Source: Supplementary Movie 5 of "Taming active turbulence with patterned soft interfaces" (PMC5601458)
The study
The authors work in vitro, without cells. Short microtubules (bovine brain tubulin) are bundled by polyethylene glycol (PEG) and cross-linked by clusters of kinesin-1 motors (Drosophila protein made in E. coli). Fuelled by ATP, the bundles form a thin, self-driven layer at a water/oil interface. The authors compare this layer on an ordinary oil and on a liquid crystal, 8CB, whose smectic-A phase forms circular domains of many sizes at the interface.

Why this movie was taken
It follows the layer over time on the patterned 8CB interface, including a domain about 200 µm across. It is a fluorescence confocal recording, single panel, in greyscale. Bright lines are fluorescently labelled microtubule bundles (3% of the tubulin is labelled); dark areas have few or no microtubules. The 8CB domains themselves are not visible in this channel. Conditions given for the matching figure are 700 µM ATP and 0.8% PEG. The movie opens with a title card; a min:sec clock is printed in the frames. Scale bar 100 µm.

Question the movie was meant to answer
How are the microtubule bundles arranged over the circular domains, and does that arrangement change with time?

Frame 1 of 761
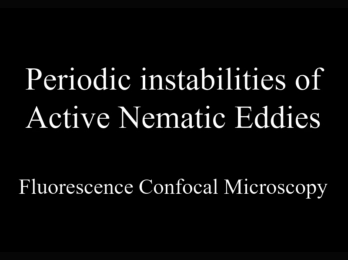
The system is a cytoskeletal material rebuilt from purified parts. PEG pushes short microtubules together by depletion, and clusters of kinesin-1 bridge neighbouring filaments. Each motor uses ATP to step toward the plus end, so a cluster spanning two antiparallel microtubules slides them apart, while one between parallel microtubules mostly just holds them together. Bundles therefore lengthen from within. In comparable layers on ordinary oil, this extension makes aligned bundles buckle and fracture, creating paired +1/2 and −1/2 defects and chaotic flow for as long as ATP lasts.

Here the layer lies on 8CB. In a smectic-A liquid, molecules slide easily within their layers but strongly resist flow across them, so each circular domain probably lets the bundles above it move more freely in some directions than in others, most likely around the domain centre. The experiment asks whether this passive friction pattern can organise the motor-driven flow, and whether the resulting arrangement lasts.

No microtubules are visible yet: this frame is a title card, so the layer's starting state is unknown. Its wording, "periodic instabilities" of "eddies", gives the authors' reading, that swirls form and repeatedly lose stability; the coming frames must show whether and how that happens.

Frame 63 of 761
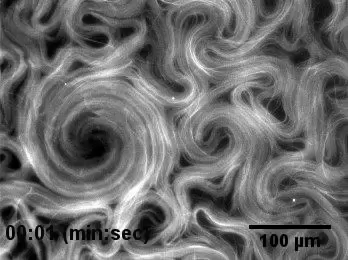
By the first second on the clock, the layer is already active-nematic-like, and the microtubules over one region have organised into a large swirl: bundles wrap around a common centre in nested, slightly spiralling arcs roughly 180 µm across, close to the size of the known 8CB domain, which probably lies beneath. Bundles following circles would fit a domain whose smectic layers are concentric at the interface, so that sliding around the centre is easy and moving in or out is costly.

Circling bundles carry a total topological charge of +1, probably as two +1/2 defects trapped near the core. The core is dark, so it holds few microtubules, while the rim is dense. Smaller swirls beside it may mark smaller domains. Elsewhere the bundles fold into hairpins around dark voids, the usual sign of extension-driven buckling and defects. One still cannot show rotation or its direction.

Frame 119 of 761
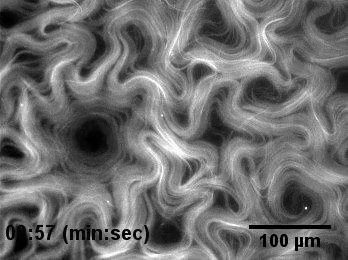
The large swirl first tightens and then loses stability from its rim. By about 29–39 s its spiral bundles have become nearly closed rings, and a bright particle riding the upper rim drifts roughly 45 µm counterclockwise in 28 s. The inner bundles turn the same way and much faster, so the whole swirl circulates. The swirl at the upper right turns the other way: its two microtubule-poor lobes circle each other clockwise, so neighbouring swirls need not share a direction.

Kinesin keeps lengthening the rings, but a ring can lengthen only by pushing outward, which domain friction and neighbouring bundles probably resist. Bundles under that load should buckle sideways. The rim kinks sharply beside the smaller swirl on its right at about 29 s; by 47–57 s folds surround the swirl, turning formerly circling bundles inward and outward, while faint inner rings survive around a broader, microtubule-poor core.

That core stays put, supporting pinning by the domain below. The swirl on the right opens into a void and is lost. This is one breakdown; recurrence is still unseen.

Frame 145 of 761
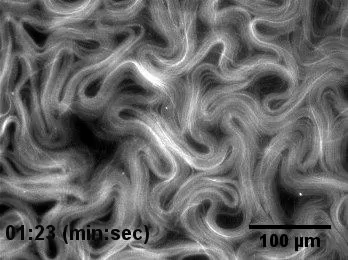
The collapse is now complete: the surrounding folds have grown into hairpins that invade the domain and erase its circular order. The faint inner rings visible at 57 s are largely gone by about 1:07–1:11, leaving an irregular, microtubule-poor core. Extension has amplified the rim's shallow waves into long loops with many legs roughly radial, as expected when bent bundles keep lengthening.

The hairpin to the right of the core, a +1/2 defect-like tip, advances about 40 µm in 26 s, both inward and counterclockwise. A particle below the core also moves inward and counterclockwise, whereas one to its left drifts outward, so the flow is no longer a simple rotation.

By 1:23, folds are narrowing the core and those to its left curve partly around it. Domain friction may be turning these incoming bundles back toward circling, but no closed swirl has re-formed. The swirl far to the lower right has also opened into a void.

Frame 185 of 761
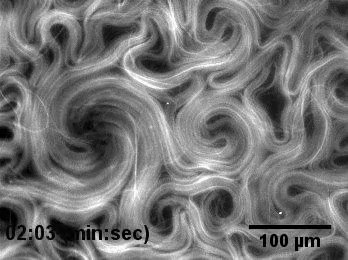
The swirl reassembles where the first one collapsed, the first evidence of recurrence. From about 1:35 to 2:03, hairpins left of the microtubule-poor core stop behaving as radial folds and are swept down around it; one travels roughly 75 µm counterclockwise in 28 s, the earlier sense of rotation. The wrapped bundles now form a spiral about 150 µm across, with the core at nearly its former position. That strongly suggests the hidden domain acts as a template: costly radial flow probably turns extending folds into circling ones. The spiral state returns about 2 min after the first.

Beside it, two hairpins curl around each other into a second swirl, about 90 µm across. Its core shows two hooked tips, supporting the +1/2 pair proposed earlier.

A thin looped bundle to the left roughly doubles its perimeter in 20 s, consistent with the kinesin-driven lengthening that should load these swirls again. Whether this one breaks down remains to be seen.

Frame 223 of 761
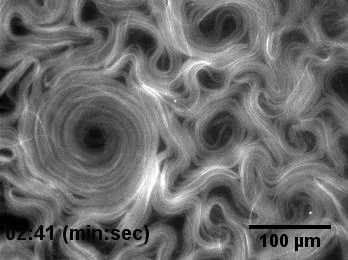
The swirl winds up again from an open spiral into nearly closed rings, repeating the first cycle's order and timing: rings dominated at about 29–39 s and return by 2:35–2:41, again about 2 min later. Its arms become steadily less radial, while the ragged core rounds into a microtubule-poor spot roughly 35 µm wide near its former position. Bundles probably wind tighter because they keep lengthening and slide more easily around the hidden domain than across it. The core's two presumed +1/2 defects are not resolved here, but the neighbouring swirl's core keeps an S-shaped bundle, as expected for such a pair.

The swirl at the upper right has also re-formed, but in the opposite sense: it turned clockwise in the first minute and now turns counterclockwise. The domain there probably fixes the site of the swirl but not its direction.

Stress in the large swirl now seems to appear at the rim, as before. After about 2:27, bundles shared with neighbouring flows kink above it and separate at its right edge, opening a small void beside a sharp U-shaped fold. The adjacent swirl loses its outer wraps and shrinks. The large swirl's inner rings remain intact, so its second breakdown is at most beginning.

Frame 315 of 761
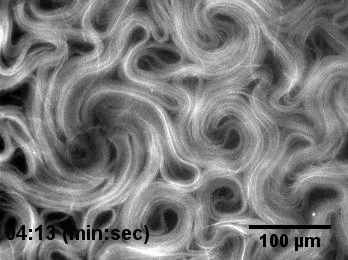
The large swirl breaks down a second time and starts rebuilding, so the instability recurs. It loads slowly and releases fast: its rings survive until about 3:11 while the microtubule-poor core widens, but by 3:27 the whole rim is buckled into lobes, and by 3:43 the circular order is gone. Lengthening rings probably push outward, emptying the centre and crowding bundles into a dense rim until it buckles.

Recovery repeats too. A fold invading from the right moves inward, then counterclockwise over the core by 3:59, and by 4:13 bundles spiral around a core about 20 µm from its old position. Domain friction probably steers the folds as before. The second breakdown followed the first by about 2.5 min and the new spiral followed the last by just over 2 min, so the cycle is only roughly regular.

The neighbouring swirl also opens into a void by 3:11 and re-forms with hooked tips by 3:59, suggesting that smaller swirls cycle as well.

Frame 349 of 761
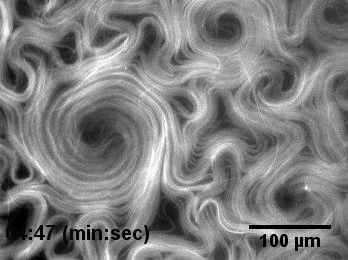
The large swirl winds up a third time, its spiral arms becoming nearly closed rings by 4:47, about 2 min after the previous ring stage. The core shows how: two microtubule-poor lobes circulate counterclockwise around each other, each covering roughly three quarters of a turn in about 30 s. This is the best support yet for a trapped, self-propelled +1/2 pair.

A particle at the upper rim travels about 40 µm in 34 s, counterclockwise and almost along a circle, but turns only about 25° around the centre. The interior therefore turns faster than the rim, which would wind the arms tighter while domain friction probably limits radial flow. Bundles now crowd along the right rim, but the rings remain intact.

Three smaller swirls to the right and below open into voids by about 4:35, while the upper one tightens into rings and new ones form farther right. The swirls therefore do not cycle in step, arguing against a field-wide trigger and for local instability.

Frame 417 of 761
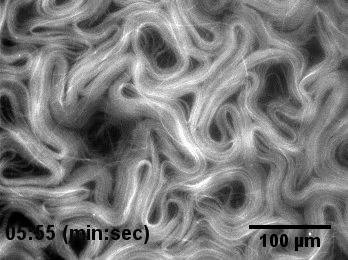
The large swirl completes its third wind-up and then collapses, again loading slowly and releasing fast. Until about 5:21 its inner rings stay nearly circular around an S-shaped core, as expected for a trapped +1/2 pair, while the interior thins and bundles crowd the rim. This fits lengthening rings pushing outward until the rim can no longer stay circular.

The right rim shows the buckling directly. Its nearly straight bundle at 4:59 is wavy by 5:11; the wave grows continuously, and by 5:31 rings just inside it are bending too. Circular order is lost between 5:31 and 5:43, about 2 min after the second collapse. By 5:55 the bulge is a sharp hairpin roughly 40 µm beyond the old rim, while other folds point inward, so many bundles now run radially. The depleted core stays in place, supporting pinning by the domain.

The upper-right swirl opens first, by 5:21; the one below it tightens, then opens by 5:55. Smaller swirls thus follow a similar sequence on their own timing.

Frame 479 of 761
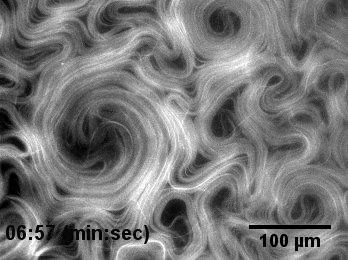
The large swirl rebuilds for a third time, and again counterclockwise. Radial folds are recycled into rings: the hairpin tip at the lower left of the core travels roughly 100 µm around it between 5:55 and 6:35, while the one below first pushes inward, then bends into the right rim by 6:27. Open spiral arms are therefore back about 2 min 15 s after the last spiral, and by 6:57 the outer bundles are nearly closed, although the broad core still holds spiral fragments.

Concentric layers could favour circling but should not select its sense. The likeliest reason for the repeated handedness is rotation that outlasts each collapse: the folds left at 5:55 are still turning counterclockwise, at roughly 1–3° per second, and this speeds up to about 6° per second inside as the arms close. Neighbouring flows could help.

At the right rim, a triangular microtubule-poor gap, probably a −1/2 defect, sits where the swirl's bundles meet its neighbour's. That neighbour unwinds into a void by 6:47, while swirls to the upper and lower right tighten around paired lobes, so the swirls remain out of step.

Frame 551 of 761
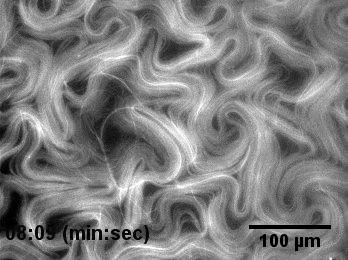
The large swirl winds up a third time since the movie's first collapse, then breaks down for the fourth time. By 7:21 its rings are nearly closed around an S-shaped core, but its lower-right rim is already folding. Circular order is then lost from outside inward: the intact rings shrink to about 100 µm across by 7:33, fade by 7:57 and are gone by 8:09, just over 2 min after the third collapse.

A bright loop of bundles at that failing rim shows the drive: it expands from about 45 to 95 µm in 36 s and sweeps into the domain. Kinesin-driven lengthening probably inflates it, so encroaching folds, as well as the swirl's own outward push, can destroy the rings. A thin bundle from the core is meanwhile drawn nearly straight toward the loop's base. It crosses the rings without following them, so it is probably under tension and perhaps slightly out of plane.

The upper-right and lower-right swirls open by 7:21–7:33; the swirl beside the right rim re-forms with hooked arms by 8:09, again out of step.

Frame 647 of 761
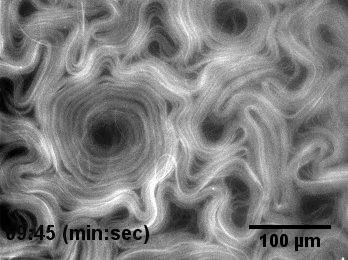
The large swirl rebuilds for the fourth time, again counterclockwise, then reaches its fifth ring stage and begins to fail at the rim. The collapsed folds supply the new rings: the hairpin left of the core is carried roughly 90 µm down and around it in 32 s, while the loop that broke the last rings is stretched into the opposite spiral arm. Spiral arms are clear by 8:57 and rings nearly closed by 9:29, just over 2 min after the previous ring stage. With no obvious slowing over five windings, ATP probably still supports steady kinesin-driven extension.

Between 9:29 and 9:45 the outer bundles buckle into lobes along the top, and those at the lower right fold outward into a sharp, dense hairpin. The inner rings remain nearly circular around a microtubule-poor core, so the fifth breakdown is only starting.

The swirl to the right opens by 8:57, and the one below becomes a void by 9:29–9:45. The upper-right swirl instead tightens around two lobes, again out of step.

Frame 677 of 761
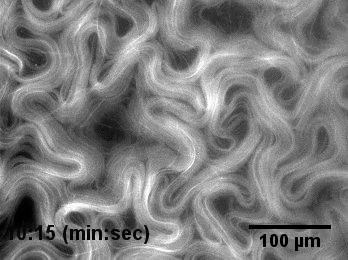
The large swirl completes its fifth breakdown, and this time the rim buckles around almost its whole circumference rather than failing mainly where one loop invades. By 9:55–9:59 the outer bundles form a star of about five lobes, which suggests that the rings' own kinesin-driven lengthening is enough to destabilise them: the extra length has to go into bends. The lobes deepen both ways. The lower-right rim bulges outward into a hairpin about 30 µm beyond its 9:45 position, while a hairpin on the left advances inward by a similar distance.

Circular order again disappears from outside inward, with rings near the core still visible at 9:59 and gone by about 10:11. The depleted core stays nearly in place. Collapses have finished about 2 to 2.5 min apart without a lengthening trend, so the drive shows no sign of running down.

The upper-right swirl also opens into a void, while hooked arms re-form in the one beside the right rim.

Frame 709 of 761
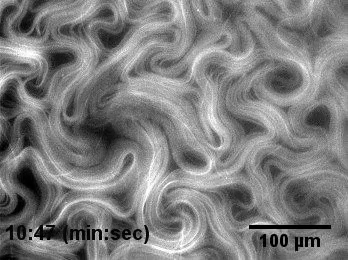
The large swirl begins its fifth rebuild, again counterclockwise, as folds left over from the collapse are swept around the core instead of through it. The hairpin at the lower left slides about 65 µm beneath the core in 32 s, and by 10:43 its tip curls upward along an arc. The one at the upper left descends about 50 µm at almost constant distance from the centre. This near-circular path is what a domain that resists radial flow should produce, although neighbouring flows could help carry the folds.

The rebuild is uneven: bundles on the left already wrap, while those to the right and below remain open arms leading outward. The microtubule-poor core narrows but stays near its former place, and no rings have closed. Arms return just under 2 min after the previous spiral, so the cycle continues without obvious slowing.

The swirl beside the right rim is lost as a hairpin advances about 45 µm past it, and a two-armed spiral forms at the lower right. The upper-right swirl, opened into a void in the last collapse, fills with folds, while a different swirl below and to the right of it closes into rings that turn clockwise. Neighbours thus differ in direction as well as timing.

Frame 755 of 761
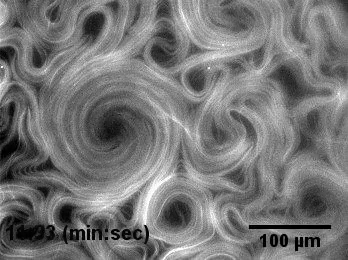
The large swirl finishes its fifth rebuild and reaches a sixth ring stage, with nearly closed bundles about 170 µm across at 11:33, just over 2 min after the last ring stage. The folds left by the collapse make it. Two large hairpins, presumably +1/2 defects, sit on roughly opposite sides of the core at 11:03 and chase each other counterclockwise. The right-hand one covers about half a turn in roughly 26 s, spiralling in from about 35 to 20 µm from the centre before it fades into the arms; the other circles farther out and has blended in by about 11:17. Smaller tips wind in nearer the centre, so which pair ends up in the +1 core cannot be told. The paths do show self-propelled tips being turned into orbits, probably by friction.

The rim is still smooth, so the next breakdown is not seen. The smaller swirl below winds from spiral to rings with a widening, depleted core in only 46 s, so smaller domains may load faster. The upper-right swirl wraps up again, the clockwise one below and to the right of it opens into a void, and hooked arms return beside the right rim. Overall, the domains probably fix where swirls form, but the arrangement keeps cycling, each on its own clock.

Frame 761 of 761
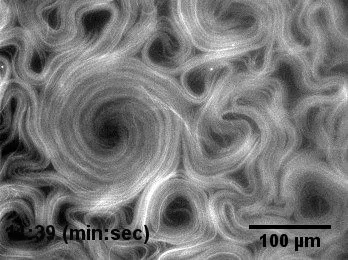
The movie ends with the large swirl still winding up, so its sixth breakdown falls outside the record. Over these 6 s its arms wrap slightly tighter around the microtubule-poor core while the rim stays smooth, which fits the slow loading phase.

The smaller swirl below is further along. Its rings, already flattened on the left at 11:33, are drawn into a pointed corner at the lower left by 11:39, and its nearly round depleted core becomes egg-shaped. This is probably early buckling as kinesin lengthens rings hemmed in by neighbouring flows, although no hairpin has broken out. The bundle inside that core turns from steep to nearly horizontal, about 60° counterclockwise, so the centre keeps rotating as its outer rings deform.

Beside the right rim, the hooked, +1/2-like tip advances about 12 µm along a counterclockwise arc, roughly 2 µm/s, so the swirl is still winding. The motors therefore remain active at the end: hidden domains probably set where bundles circle, but no swirl settles into a lasting arrangement.

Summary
Kinesin-1 clusters use ATP to slide antiparallel microtubules apart, so the PEG-bundled filaments lengthen from within, then bend and fold. On patterned 8CB, this drive is probably channelled by the smectic domains; other work describes their layers as concentric rings, with much lower shear stress along them than across (PMC6104062). Over the largest presumed domain, bundles form a counterclockwise swirl about 170–180 µm across, repeatedly winding from open spiral to nearly closed rings (about 0:29–0:39, 2:35–2:41, 4:47, 6:57–7:21, 9:29 and 11:33). As rings lengthen, the core loses microtubules and the rim becomes dense, then buckles into lobes and hairpins. Circular order was lost by about 1:11, 3:43, 5:43, 8:09 and 10:11. In the mid-zone of the swirl it fell within about 12–26 s but took 28–42 s to return. Each time, folds were swept around the core into a new spiral (for example 2:03, 4:13 and 8:57), with +1/2-like tips orbiting near its centre. Smaller swirls cycled out of step, and some turned clockwise. The last wind-up was unfinished at 11:39, with no clear slowing.

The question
Over the largest presumed domain, bundles circle a microtubule-poor core as spirals or nearly closed rings, but this arrangement does not last. It cycles through winding, rim buckling, disordered folds and rebuilding; successive losses of order came about 150, 130, 132 and 132 s apart. Frame 185 shows the spiral, frame 417 the collapsed folds, frame 647 rings with a buckling rim, and frame 761 another wind-up. The site itself persists: the large swirl and the recurring smaller ones drift together by only about 2 µm per minute, so they re-form in roughly the same places relative to one another. On ordinary oil, in a companion movie, no place keeps such circling. The movie clearly answers whether the arrangement changes, with five complete collapses. It answers only partly how bundles sit over the domains: those are invisible here, so their outlines, the layer orientation and the friction mechanism are inferred, although companion movies show swirls over circular domains and particles orbiting a domain's centre.

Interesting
First, all five rebuilds of the large swirl turned counterclockwise, and its outer bundles kept creeping that way even through the collapses. Residual rotation is therefore the likeliest memory. The direction is not built into the material or the site: one smaller swirl turned clockwise each time it was seen, and the upper-right one turned clockwise at first but counterclockwise from about 2:05 on. A smaller swirl may lose its rotation more easily. Tracking many isolated domains, or pausing and restarting the motors with light-released ATP, would test for memory.

Second, the core empties as rings tighten. Outward pushing may move filaments to the rim, with local density setting when it buckles. I am fairly sure of the dimming, which was strongest in the first two cycles, but less sure of transport, because bundles could leave the focal plane. Calibrated z-stacks and photobleached or photoactivated spots would distinguish these.

Third, swirls cycle out of step, and one small swirl went from spiral to rings in 46 s. Smaller domains may load faster, but neighbours can also break a rim, as the loop did around 7:21–7:57. I am confident about the asynchrony, but the size effect is only suggestive. Imaging domains and microtubules together, measuring period against diameter, spacing and ATP, would test it.

